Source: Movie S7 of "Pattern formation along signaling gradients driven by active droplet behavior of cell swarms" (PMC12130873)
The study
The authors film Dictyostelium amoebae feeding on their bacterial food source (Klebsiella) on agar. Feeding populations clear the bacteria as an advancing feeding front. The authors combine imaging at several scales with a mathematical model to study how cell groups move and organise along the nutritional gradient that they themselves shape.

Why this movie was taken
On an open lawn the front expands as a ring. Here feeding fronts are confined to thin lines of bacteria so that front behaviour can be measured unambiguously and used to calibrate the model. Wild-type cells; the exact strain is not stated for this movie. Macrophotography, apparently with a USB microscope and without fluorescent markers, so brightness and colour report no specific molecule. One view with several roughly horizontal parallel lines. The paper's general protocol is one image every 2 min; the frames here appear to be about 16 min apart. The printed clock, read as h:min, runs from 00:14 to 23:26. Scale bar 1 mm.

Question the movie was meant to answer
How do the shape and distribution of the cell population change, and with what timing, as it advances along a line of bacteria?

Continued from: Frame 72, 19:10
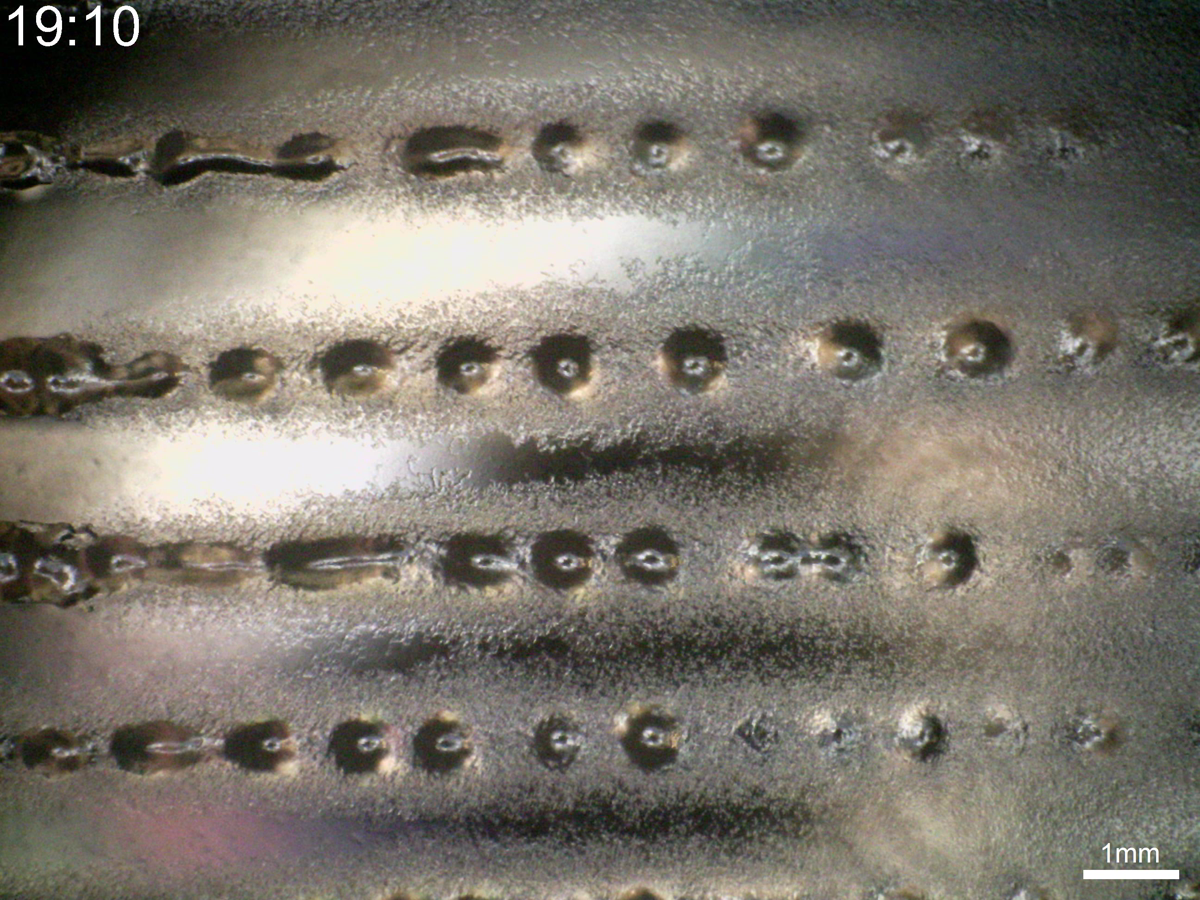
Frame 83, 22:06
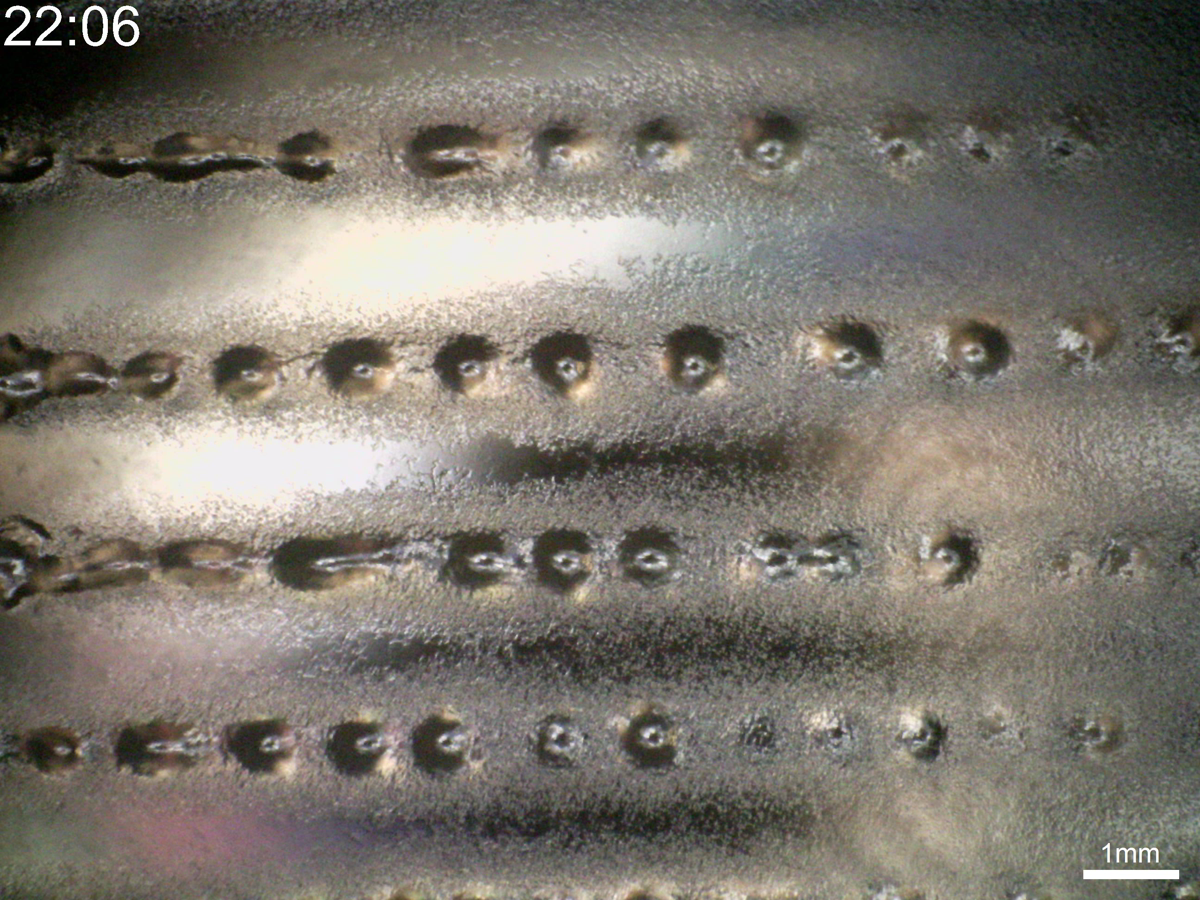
The feeding populations keep moving out of view at their steady pace, turning their rears into new islands. In the second and third lines the back of the swelling retreated about 0.6 mm in 3 h (3-4 µm/min) while the tail held its place. The second line's tail tip rounded by about 20:14 and has now nearly or fully pinched off, with another lobe already necking behind the swelling. Their centres lie roughly 0.8-1 mm from their neighbours, at the close end of the earlier spacing, so each cycle probably repeats: the front advances, stranded material stretches, and cohesion or surface tension beads it.

The top line's strand, made from swelling at 19:10, has become scalloped, and from about 20:46 a grainy gap crossed by at most a faint thread parts it from the leading portion. Its shape continued to change behind that gap, so breakup does not require the swelling to be close by.

Older islands stay put, and several small ones look flatter and more ragged, perhaps from cell dispersal. Faint threads between second-line islands are slightly clearer; they could be cell trails or old streak edges, and do not establish aggregation.

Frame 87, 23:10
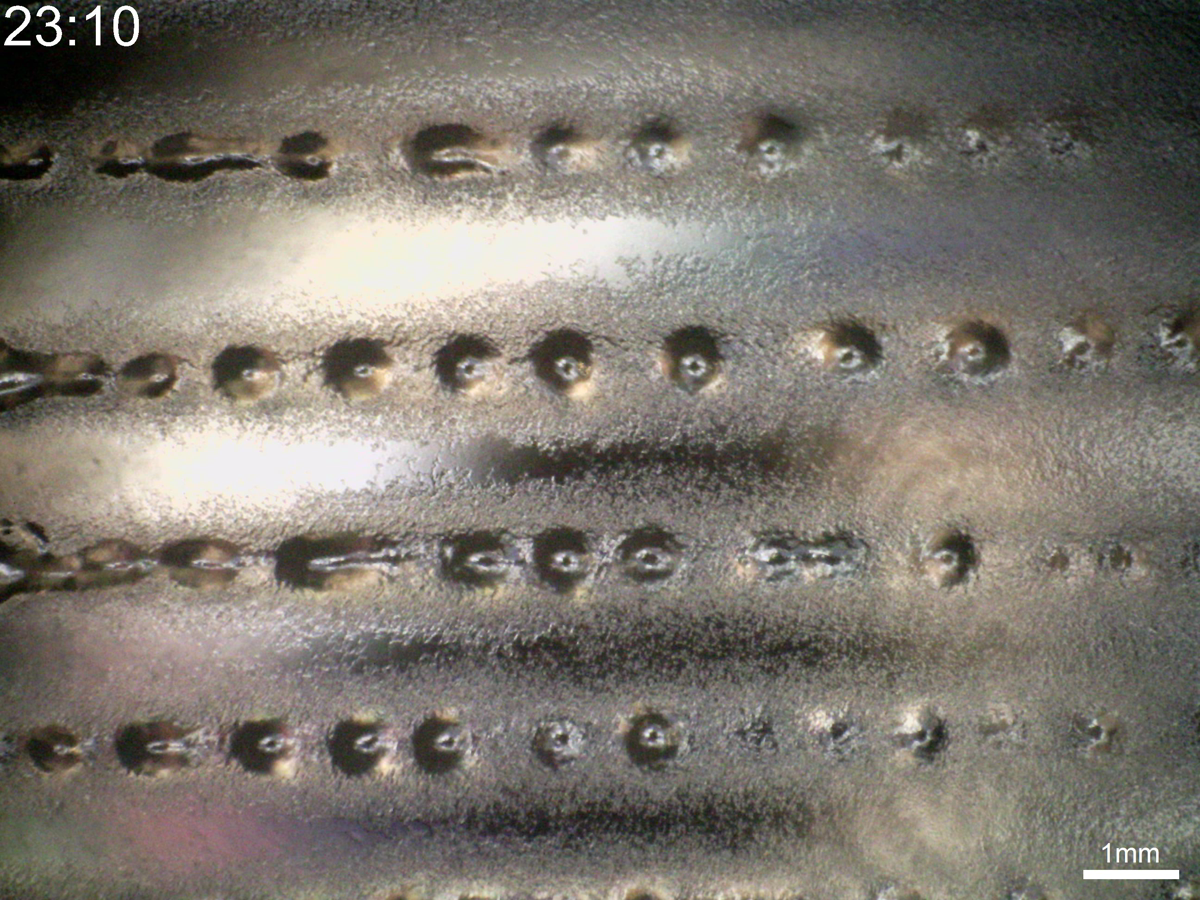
The feeding populations continue the same cycle, and the clearest change is that their stranded rears are separating. In the top line, the strand's forward tip, already parted from the leading portion, drew back about 0.2 mm, most of it between 22:06 and 22:22, and the end is rounding into a lobe. At its other end, the bridge to the strand's rear lobe has thinned to a thread, so the strand is dividing again. The tip withdrew more than an hour after the gap opened, so it is only weak support for cohesion or surface tension gathering the material; cells leaving a thin tip would look similar. In the second line, the newest island's link has thinned or parted, and the swelling's visible rear has narrowed as the population moves on. The third line's beaded tail has barely changed.

Older islands hold their positions but slowly lose relief: the third line's dumbbell and several small bottom-line islands look flatter and more ragged. Cells are probably dispersing from them, although shrinkage or drainage of fluid could also flatten them. A store of trapped bacteria is a less likely reason: in the authors' labelled movies, older shed clumps show little or no bacterial signal. No aggregation streams are visible after some 23 h, though this view would miss early cAMP signalling.

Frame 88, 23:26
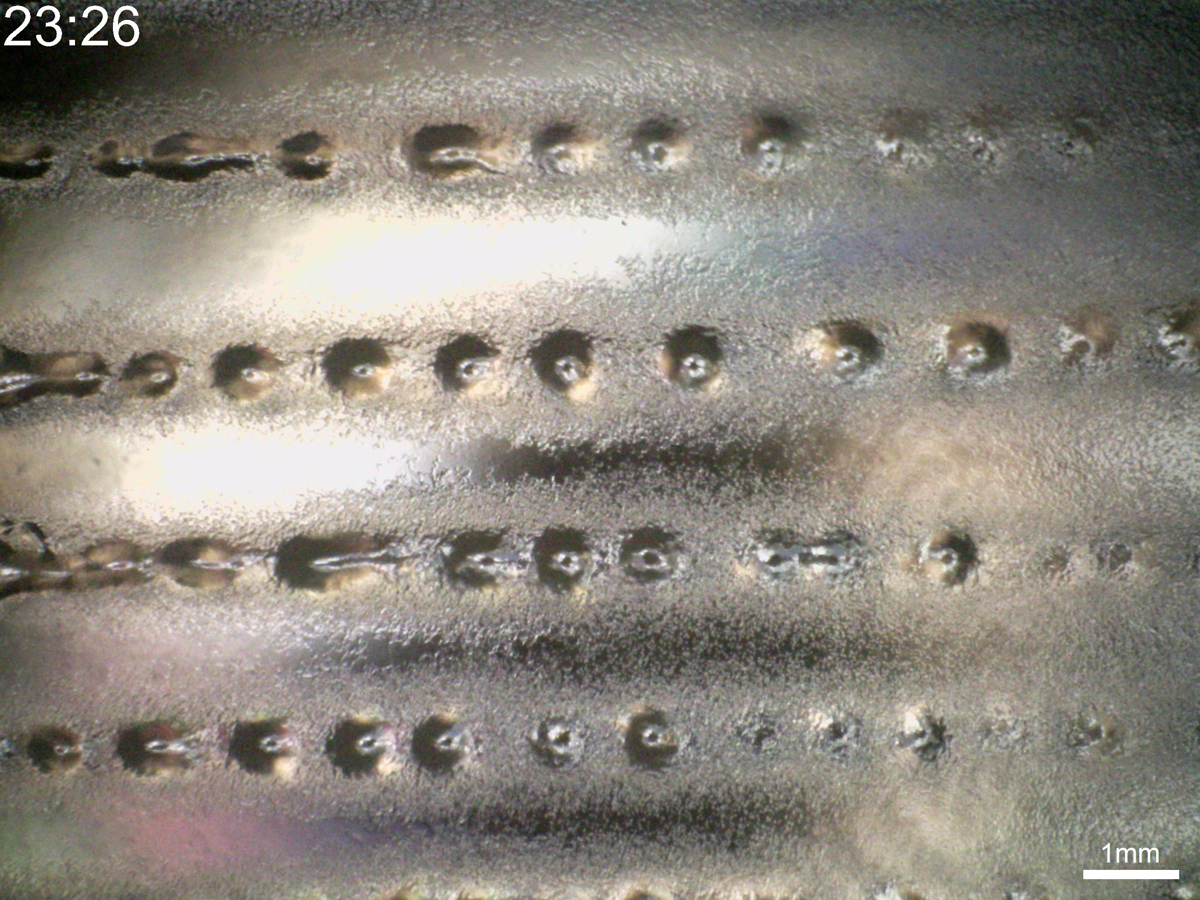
The stranded populations barely changed in these last 16 min. At 3-4 µm/min the fronts, now out of view, would advance only about 0.05 mm, and the island positions hold. In the top line, the strand's forward tip has stopped drawing back measurably, so the withdrawal I noted at 23:10 was brief compared with the hours that necking takes. The third line's necks persist. The flattening of older islands is too slow to judge here, particularly because this last image is brighter overall.

Over the whole movie, the amoebae advance along the food while their rear breaks off in pieces that stay behind. With islands roughly 0.8-1.5 mm apart, typically about 1.1 mm, the later pace of 3-4 µm/min implies about one per 5-6 h, and somewhat shorter intervals at the faster early pace. Food depletion probably strands the rear cells and cohesion or surface tension then beads them, but the movie cannot separate adhesion from fluid forces. No aggregation streams are visible.

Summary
Dictyostelium amoebae advance along lines of Klebsiella by eating the bacteria, whose products, from other work, also attract them. They therefore probably steepen and carry their own gradient, which in folate assays guides only the leading cells (PMC4794234). At 00:14 feeding is already established: a swollen, wrinkled zone meets intact food, flanked by a carpet of probable single amoebae, with rounded islands behind. By 07:58 the zones have moved about 2-2.5 mm (4-5 µm/min), while the rears stay anchored and stretch into tails. From 07:58 to about 16:00 the second and third lines' fronts average nearer 3-3.5 µm/min, so the "steady" pace I described hides a modest slowing. Tails neck, scallop and separate into islands that barely drift; swellings also split, then partly rebuild (second line, 13:18-16:14). Beside them, the carpet spreads slowly over bare agar, nearly closing gaps of about 1 mm between lower lines by 16:14-19:10. From about 19:10 the fronts leave view, and by 22:06-23:26 rows of islands occupy the cleared lines while older ones flatten. Rear cells probably lose the gradient, and cohesion or surface tension then beads the stranded cells.

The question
The movie answers this largely. A compact leading swelling advances, its rear stretches over hours (00:14-07:58), necks (10:22-13:18), and becomes nearly stationary islands about 0.8-1.5 mm apart, typically 1.1 mm (16:14-23:26). At 3-4 µm/min, that implies roughly one island per 5-6 h, an inferred interval; in the second line the actual separations come unevenly. The population thus ends in three parts: the moving swelling, the islands, and a thin carpet that follows the flanks and spreads sideways at about 1 µm/min or less. This view has no markers, but in the authors' labelled open-lawn movies the swelling is a thick mix of amoebae and bacteria, and shed clumps are mostly amoebae, with little bacterial signal once old. Front motion after about 19:10 is out of view, so long-term speed cannot be measured.

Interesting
1. Islands bead in place at a loosely regular spacing, as a cohesive liquid column might. I am confident of the beading, but not of its cause. The authors' simulation treats the swarm as an active thin film and also leaves stationary, rounded clumps behind, which shows that such a mechanism could suffice. Adhesion mutants, and varied line width or surface wetness, would separate cell adhesion from fluid forces.

2. Shedding probably does not need cAMP signalling. No streams appear here, although they are obvious in the cleared centre of the authors' wild-type colony in a similar view, and their acaA- colony, which shows no streams, also sheds clumps. Older islands nevertheless flatten over many hours here. The flattening is clear; dispersal of cells is a guess. Filming acaA- cells on lines, and tracking labelled cells around old islands, would test both.

3. In the top line, the wrinkled zone outran its flanking amoebae by 13:18, and much of it had become strand by 19:10. Wrinkling may be a mechanical deformation of the bacterial ridge that can spread ahead of feeding. Confidence is low, from one line. Labelled cells and beads in the ridge would show whether deformation precedes cell arrival.

